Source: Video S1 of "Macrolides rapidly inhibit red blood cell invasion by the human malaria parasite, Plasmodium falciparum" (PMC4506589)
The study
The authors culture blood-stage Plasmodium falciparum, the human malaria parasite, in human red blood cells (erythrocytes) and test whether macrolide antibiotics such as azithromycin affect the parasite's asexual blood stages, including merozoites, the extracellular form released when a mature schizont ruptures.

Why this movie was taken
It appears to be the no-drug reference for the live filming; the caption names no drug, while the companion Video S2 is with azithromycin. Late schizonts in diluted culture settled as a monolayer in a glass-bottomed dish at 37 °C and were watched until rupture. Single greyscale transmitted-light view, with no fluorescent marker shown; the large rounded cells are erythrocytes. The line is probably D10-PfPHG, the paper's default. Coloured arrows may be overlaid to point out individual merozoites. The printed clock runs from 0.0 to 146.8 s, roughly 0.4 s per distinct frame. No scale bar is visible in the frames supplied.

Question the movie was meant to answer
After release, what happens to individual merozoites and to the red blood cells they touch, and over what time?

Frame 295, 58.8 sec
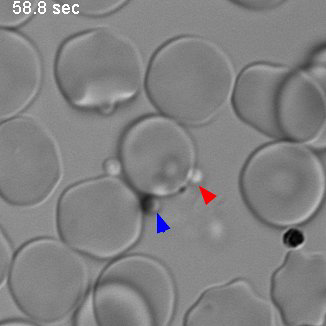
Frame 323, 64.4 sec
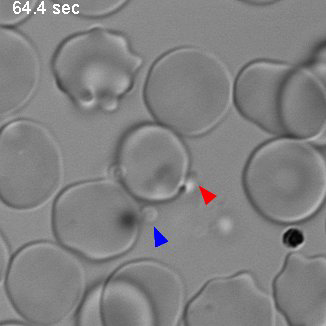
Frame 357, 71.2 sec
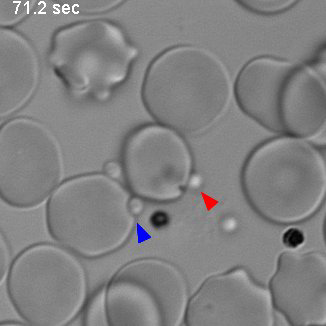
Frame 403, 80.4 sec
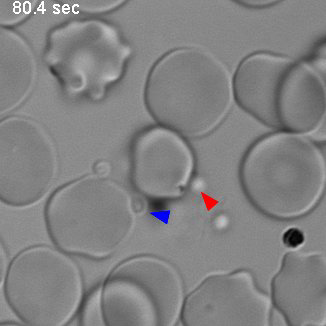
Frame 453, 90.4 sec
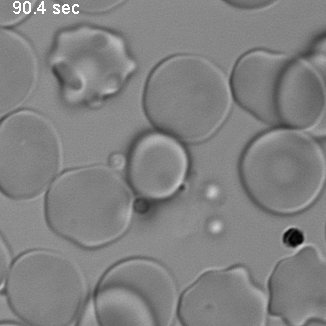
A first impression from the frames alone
Two probably invaded hosts take opposite shapes: one crenates at nearly full diameter, the other becomes a small, smooth, round cell. Seen: both cells start changing at about 49-50 s. The upper-left cell grows points but stays close to its original width. The central cell gains no points, contracts to about 70% of its starting diameter by about 90 s, gains a thick bright rim, and stays that way to 146.8 s. A right-hand neighbour keeps its size, so scale or focus does not explain it. Known: crenation is the usual response after invasion. Inference: textbook human disc dimensions give a constant-area sphere of roughly 80% of the disc diameter, so 70% implies that membrane was lost, internalised or hidden. A deep cup (stomatocyte) seen along its axis would also look like a small round cell with a bright rim, and would mean the membrane bent the opposite way from an echinocyte. An unsealed entry site or early lysis is also possible.

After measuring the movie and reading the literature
Invaded red cell becomes small smooth ball
In one film, one of two red blood cells marked as entered by malaria parasites turned spiky as usual, while the other shrank in outline to a smooth circle about 70% as wide and had not recovered when the film ended at 147 seconds; why they differed is untested.

What cannot be tested comes first. There is one cell, one film, no depth, no scale and no volume readout; the only companion film contains no invasion. Three-dimensional shape, cause and fate are therefore open.

What is seen is solid. After a merozoite enters, a red cell usually crenates within a minute. Here 1 of 2 hosts marked as invaded did so. The other, central cell departs from baseline at 53 s, is half-way at 66 s, 90% done by 87 s, and stays at 0.68 of its starting diameter to the end. An independent fit agrees (-32%); the outer dark ring gives 0.74. It ends nearly perfectly circular without spicules. Three clean bystanders change by about 1% or less. The lower-left neighbour, with attached but non-entering merozoites, shrinks by about 4%. In the azithromycin film 0 of 5 measured cells rounds, one of them judged by eye because its fit failed.

The first reader's contrast is too strong. The crenating cell also contracts, by about 17%, then partly recovers. No cup mouth is seen.

With textbook dimensions, a sphere of constant area would be 0.83-0.84 of the disc diameter and one of constant volume 0.71-0.75. The measurement fits the second, so a smooth near-sphere with about 20-35% of its outer membrane internalised or hidden is the likeliest reading (about 60%). Vacuole formation removes host area and raises sphericity after one or two entries (PMC8206130), but two vacuoles probably do not cover this deficit. A hidden cup (about 18%) or rounding before lysis (about 15%; PMC7723409) remains possible.

Green arrows mark two entries here and one in the crenating cell. It is tempting to say that a second parasite switches spicules to sphere. The evidence is one cell against one; contraction begins at or before the second arrow, and a published double entry ended in echinocytosis (PMC9712106). I give this 0.12.

The source paper's live-filming figures (1e, 4, 7d), text and supplement tally merozoite outcomes and do not describe host shape. Echinocytosis is already known to be absent after about a quarter of D10 invasions (PMC4344246). What is left as new is a single, timed wild-type example of what a host may do instead: a new case of a known kind.

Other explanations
1) Stomatocyte or deep cup seen end-on (about 18%). For: bright thick rim, and hidden membrane would explain the deficit that vacuoles do not. Against: no mouth or slit appears, and the outline goes from disc through facets to circle. Cannot be excluded without z.
2) Rounding before lysis through an unsealed entry site (about 15%). For: PMC7723409 shows hosts of defective merozoites staying rounded and then lysing minutes later, and ghosts at low frequency in controls. Against: rim contrast rises to the end, so no ghost forms by 146.8 s. The film is too short to judge.
3) Tilt, lift or focus (about 4%). Against: bystanders stable, all calipers shrink to a circle, rim stays sharp.
4) Rounding unrelated to invasion (about 3%). For: a static bright-rimmed cell in Video S2 shows the look is not specific, and the lower-left neighbour shrinks slightly without marked entry. Against: timing matches the neighbour's crenation, and no bystander does it.

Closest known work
All opened, at keyword passages unless stated.
PMC8206130 (Fig. 2 caption read), nearest: after one or two entries the P. falciparum host loses surface equal to the vacuoles (n = 16) and becomes 'more spherical'; echinocyte III is 'a spherical cell with 10 or more spicules'. Same: sphering and area loss. Differs: no smooth, spicule-free end state in what I read.
PMC4344246: same filming method; echinocytosis follows 72.7% of D10 invasions, so its absence is expected in about a quarter. The shape of those hosts is not described in the passages read.
PMC7723409: persistent rounding, then lysis, of hosts with SUB2- or AMA1-deficient merozoites. Same: rounded host. Differs: mutants, lysis.
PMC3515438: P. falciparum echinocytosis lasts about 426 s, longer than our film.
PMC9712106: two merozoites enter one cell, then echinocytosis; speaks against entry number as the cause.
PMC7644091: host shrinks and forms spicules. PMC11441699: echinocytosis without entry. PMC6033891: no match. PMC6148197: Babesia, not relevant.
Left as new: one wild-type example, with timing and size, of a smooth contraction in place of spicules.

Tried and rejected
Focus, scale, tilt and splicing. The claim that the crenating cell keeps its width: rejected, -17%. 'Below any plausible sphere': softened, since 0.68-0.74 is below a constant-area sphere but fits a constant-volume one. Completed lysis within the film: rejected, rim contrast rises. Centre intensity as a haemoglobin readout: unusable, the background patch drifts late (136.4 s); for the record, the central cell reads closer to background at the end (-1.7) than upper-right (-6.0), which cannot be excluded as early haemoglobin loss. Upper-left automatic onset (28.4 s) reflects merozoite deformation and the arrow overlay. First Video S2 tracking leaked and was replaced by a check, where one cell is still misfitted at the end.

